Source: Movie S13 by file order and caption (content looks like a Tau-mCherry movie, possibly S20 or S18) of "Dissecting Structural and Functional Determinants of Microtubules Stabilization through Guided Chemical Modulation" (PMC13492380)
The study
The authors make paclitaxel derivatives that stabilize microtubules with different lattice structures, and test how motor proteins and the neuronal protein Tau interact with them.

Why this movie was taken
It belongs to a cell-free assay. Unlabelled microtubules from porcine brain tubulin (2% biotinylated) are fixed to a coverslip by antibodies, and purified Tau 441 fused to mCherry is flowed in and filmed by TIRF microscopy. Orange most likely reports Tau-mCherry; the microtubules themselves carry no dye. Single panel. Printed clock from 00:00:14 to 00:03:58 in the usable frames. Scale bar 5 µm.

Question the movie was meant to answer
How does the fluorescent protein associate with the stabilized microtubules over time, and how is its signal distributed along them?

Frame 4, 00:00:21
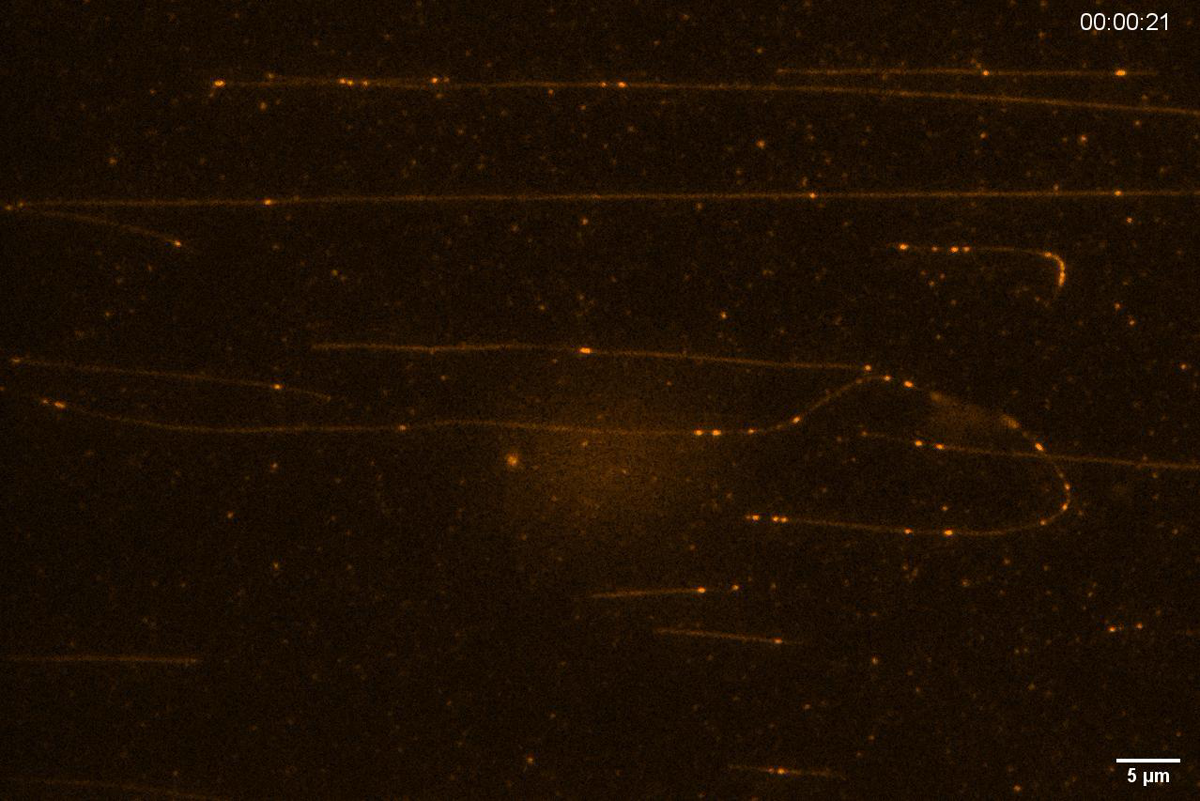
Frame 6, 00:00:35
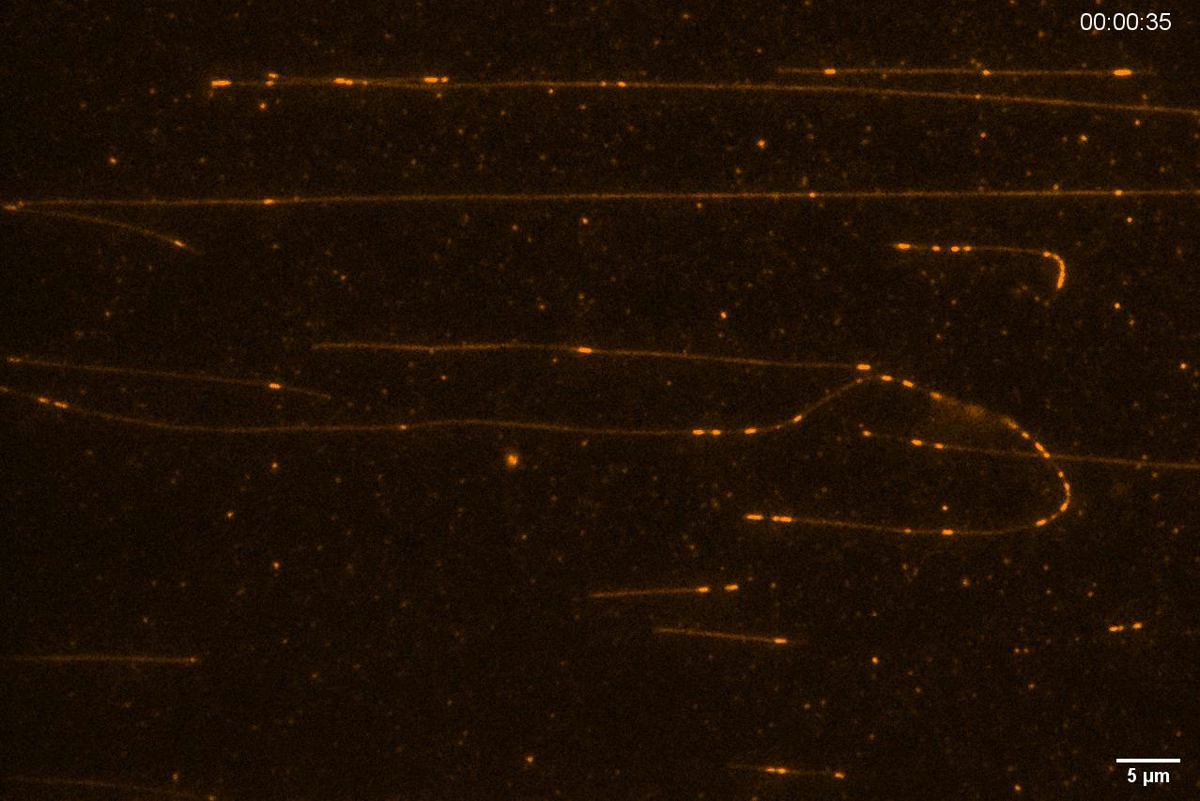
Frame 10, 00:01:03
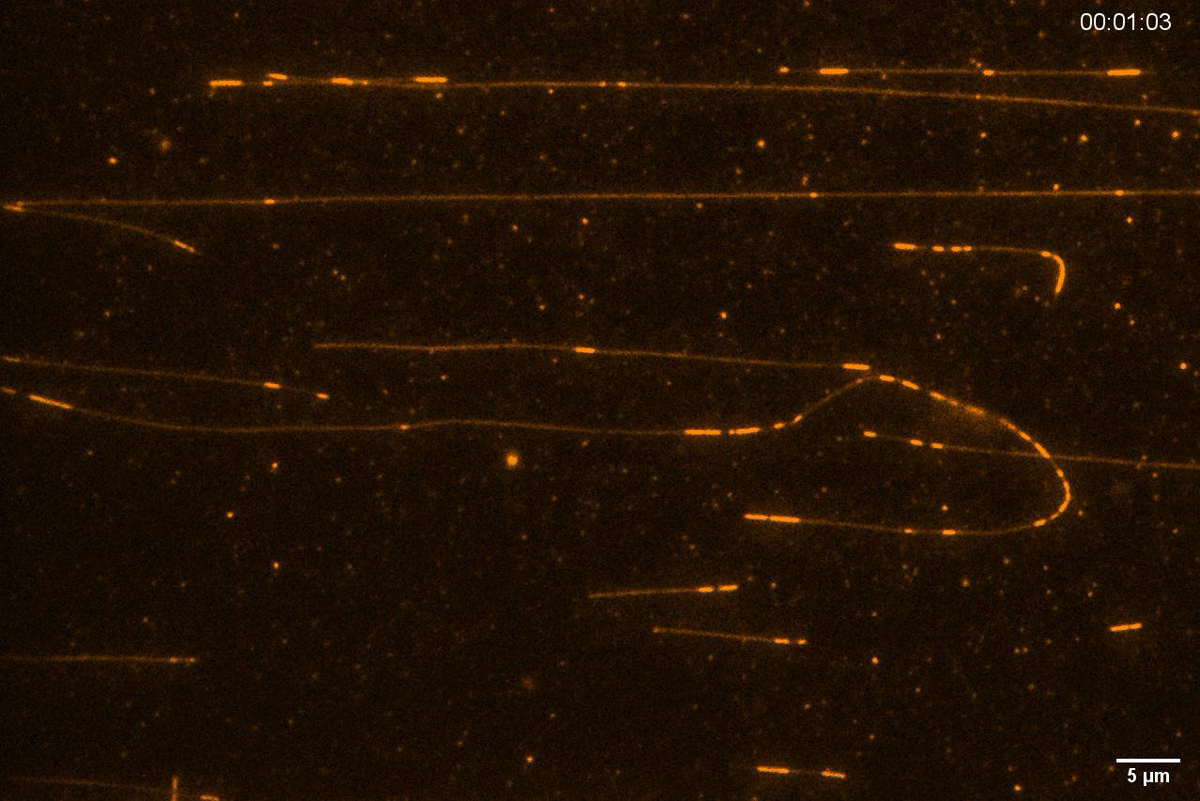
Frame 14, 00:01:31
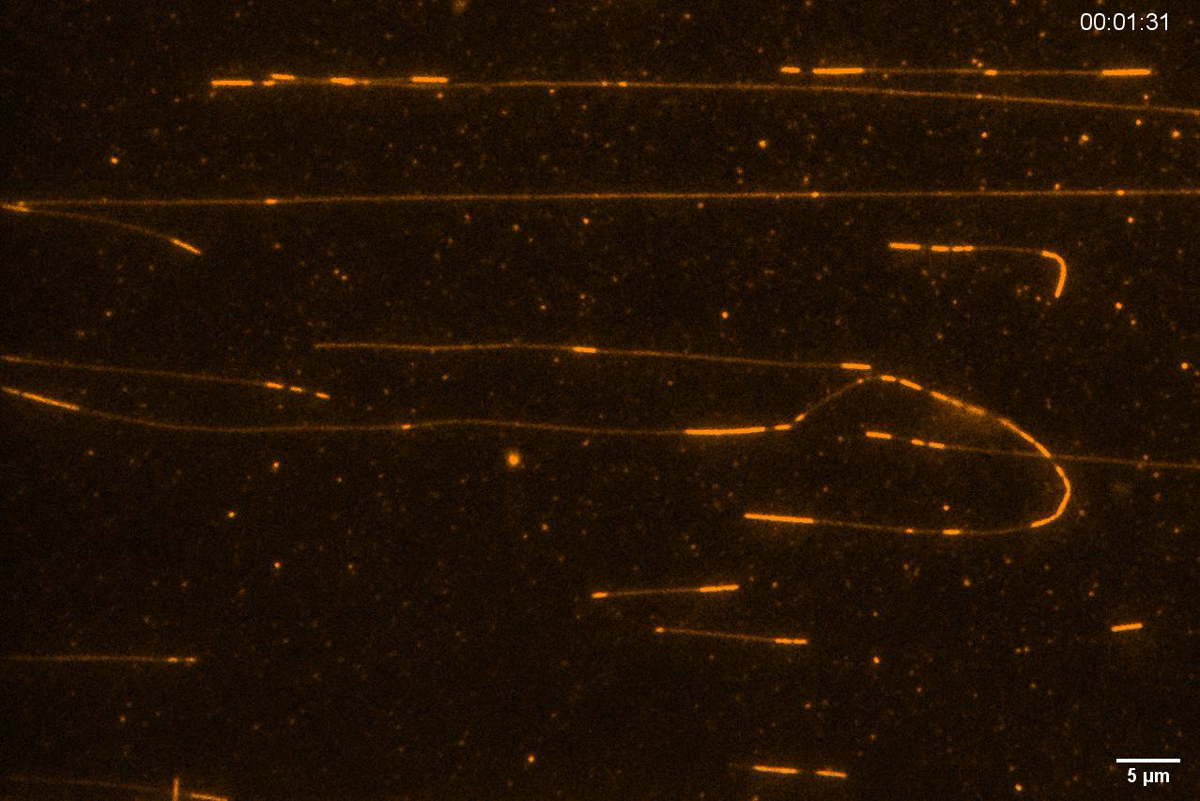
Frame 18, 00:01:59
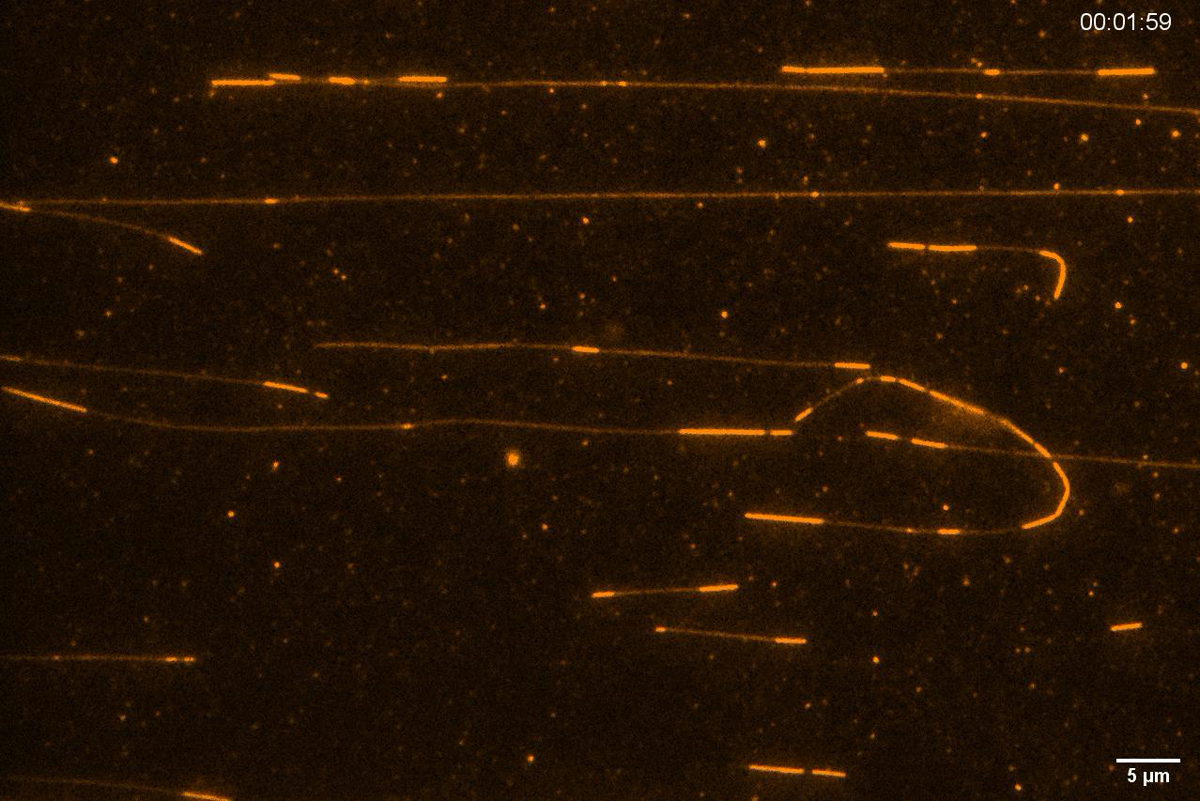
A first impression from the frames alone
On one filament an early end patch stops growing while a later patch at the opposite end starts and grows. Seen: on the upper short microtubule, Tau puncta near the right-hand end appear by 0:21 and fuse by about 1:24 into a patch near 3 µm long. Its inner edge then barely moves until 3:58. The opposite tip gains a dot only at about 1:17, and that dot lengthens into a patch of a few µm. The lower short microtubule shows the same order on a smaller scale: its first end patch is nearly static after about 1:31, and a patch at the other end starts later and extends. Both filaments keep a sparse middle. Inference: free Tau is shared and the polymer is the same, so supply, drug dose or filament identity cannot explain the arrest. A local boundary must stop the old edge, such as a protofilament-number change, a defect, a surface anchor resisting compaction, or a patch edge facing the slow polarity direction. The notes compare edges between microtubules but do not use this same-filament control.

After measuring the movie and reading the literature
Some Tau patch edges stall, then release
On two short drug-stabilized microtubules one edge of a Tau patch stayed almost still for minutes while a patch at the opposite end grew, both stalled edges later moved on, and on one of the two the growing edge then stalled.

What could not be tested comes first. The movies hold no lattice readout, polarity mark or anchor map, dose is confounded with time, and the GMPCPP and PTXpre movies were not opened. The cause of what follows is therefore inferred.

Tau coats paclitaxel-type microtubules in dense patches, called envelopes, that grow at their edges. The first reader saw an early patch stop on two short filaments while a later one grew at the opposite end. The contrast holds in 2 of 2, but the early inner edge did not grow and then stop. Drift-corrected kymographs and edge fits put the upper one at 9.41 µm when first seen and 9.28 µm at 3:58. Its patch extended only toward the tip and fused with a tip patch. The opposite patch, born at 1:10, advanced 1.17±0.035 µm/min against 0.03±0.01. The lower old edge crept early, stalled, then moved half a micrometre in frames 33-35.

Across the field 12 of 48 sampled edges moved at most 0.1 µm/min, on 7 of 11 paths; four lie on a line that may be a bundle. In si_022, probably the 1b movie, 1 of 7 kymographs clearly shows such edges, by eye only.

File si_017 shows the same filaments later, apparently at 40 nM. The upper stalled edge holds for the first frames, then runs at about 2 µm/min, while the formerly mobile edge stands near 5.9 µm for about 70 s. This exchange occurs in 1 of 2 filaments; on the lower one both edges move. It argues against polarity alone there. Release itself does not require more Tau, since the lower edge let go at 10 nM. The upper filament fills evenly (213, 222, 219), against a second hidden microtubule; the lower ends uneven (208, 204, 141), so overlap is less firmly excluded.

Local lattice differences are my best explanation (about 55%), with anchors or compaction strain next. A possible cue, higher diffuse Tau on the stalled side, is seen in 2 of 2 filaments but is weak across the field (rho -0.26 within filament, p 0.04) with exceptions both ways.

The source reports mean coverage and initial growth, not individual edges, in the passages read. None of its figures could be viewed, including the kymograph panel, and si_001 was not opened. The nearest paper opened, PMC13128492, establishes boundary growth. Minute-long stalls and releases of single edges were not found, but the founding envelope papers were not reachable. I score this as a new case of a known kind.

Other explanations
1. Surface anchors or strain resisting compaction (about 25%). For: antibody-held microtubules; Tau is known to compact taxol lattice; the upper filament's ends moved inward (+0.12 and -0.05 µm); its left edge resumed as the right one slowed. Against: 1 of 2, the lower filament, moved both edges together at 40 nM. Untested: no anchor map.

2. Polarity as sole cause (about 8%). Against: role swap on 1 of 2 filaments, and late release of the lower edge. Polarity could still bias rates; untested.

3. Chance pausing of a growing edge with no fixed site (about 7%). For: release at arbitrary times, few edges. Against: stalls lasting over 3 min in 2 of 2. Not modelled.

4. Overlapping microtubules (about 3% for the upper filament, somewhat more for the lower). Against: upper stretches fill equally (213, 222, 219). The lower is unequal at the end (208, 204, 141), though 188 vs 182 early; late dimming by lift from the surface is inferred. Long lines elsewhere may be bundles and contribute 4 of the 12 stalled edges (path long3).

5. Depletion, bleaching, drift or threshold (under 3%). Against: the other end grows at the same time; three thresholds agree. Young edges do slow with time, so some shared slowing exists.

6. TIRF height giving a false diffuse step: possible, especially for the lower tip, which dims late.

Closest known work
Nearest opened: PMC13128492 (keyword passages): Tau envelopes grow and shrink only at their boundaries. Same: edge-driven growth. Left as new: individual edges stalled for minutes at one place while another edge of the same microtubule grows, with later release.

- PMC13492380 (source, sections opened): same data; mean coverage and initial growth only.
- PMC13619133 (keyword passages): sharp boundaries, Tau compacts taxol lattice, GMPCPP prevents it. No edge kinetics seen.
- PMC13714281 (keyword passages): compaction above a Tau occupancy threshold. No stalled edges seen.
- PMC9589210 (keyword passages): nonuniform static Tau patches on Taxol microtubules. No edge kinetics seen.
- PMC10505170 (abstract only, not opened): taxol expands some isotype segments and not others. No Tau.
- PMC8713758, PMC9788831 (abstracts only, not opened): lattice defects, seam and protofilament changes. No Tau envelopes.
- Tan 2019 and Siahaan 2019/2022, cited in these papers, were not returned by searches and not read; their kymographs could already show this.

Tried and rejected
- "Early patch grows, then stops": rejected; its inner edge was near still from first detection and the patch extended outward.
- Permanent arrest: rejected, 2 of 2 released.
- Higher Tau needed for release: rejected for the lower filament (released at 10 nM); for the upper, dose and elapsed time are confounded.
- Role swap as a general rule: 1 of 2 only.
- Polarity as sole cause: contradicted by that one filament and by the lower release.
- Strict "one edge at a time" strain rule: contradicted by the lower filament at 40 nM.
- Low early diffuse Tau predicts fast edges: weak field-wide, with clear exceptions.
- Overlap of two microtubules: unlikely for the upper; less firmly excluded for the lower.
- A check cropped only the lower filament; corrected in a check.

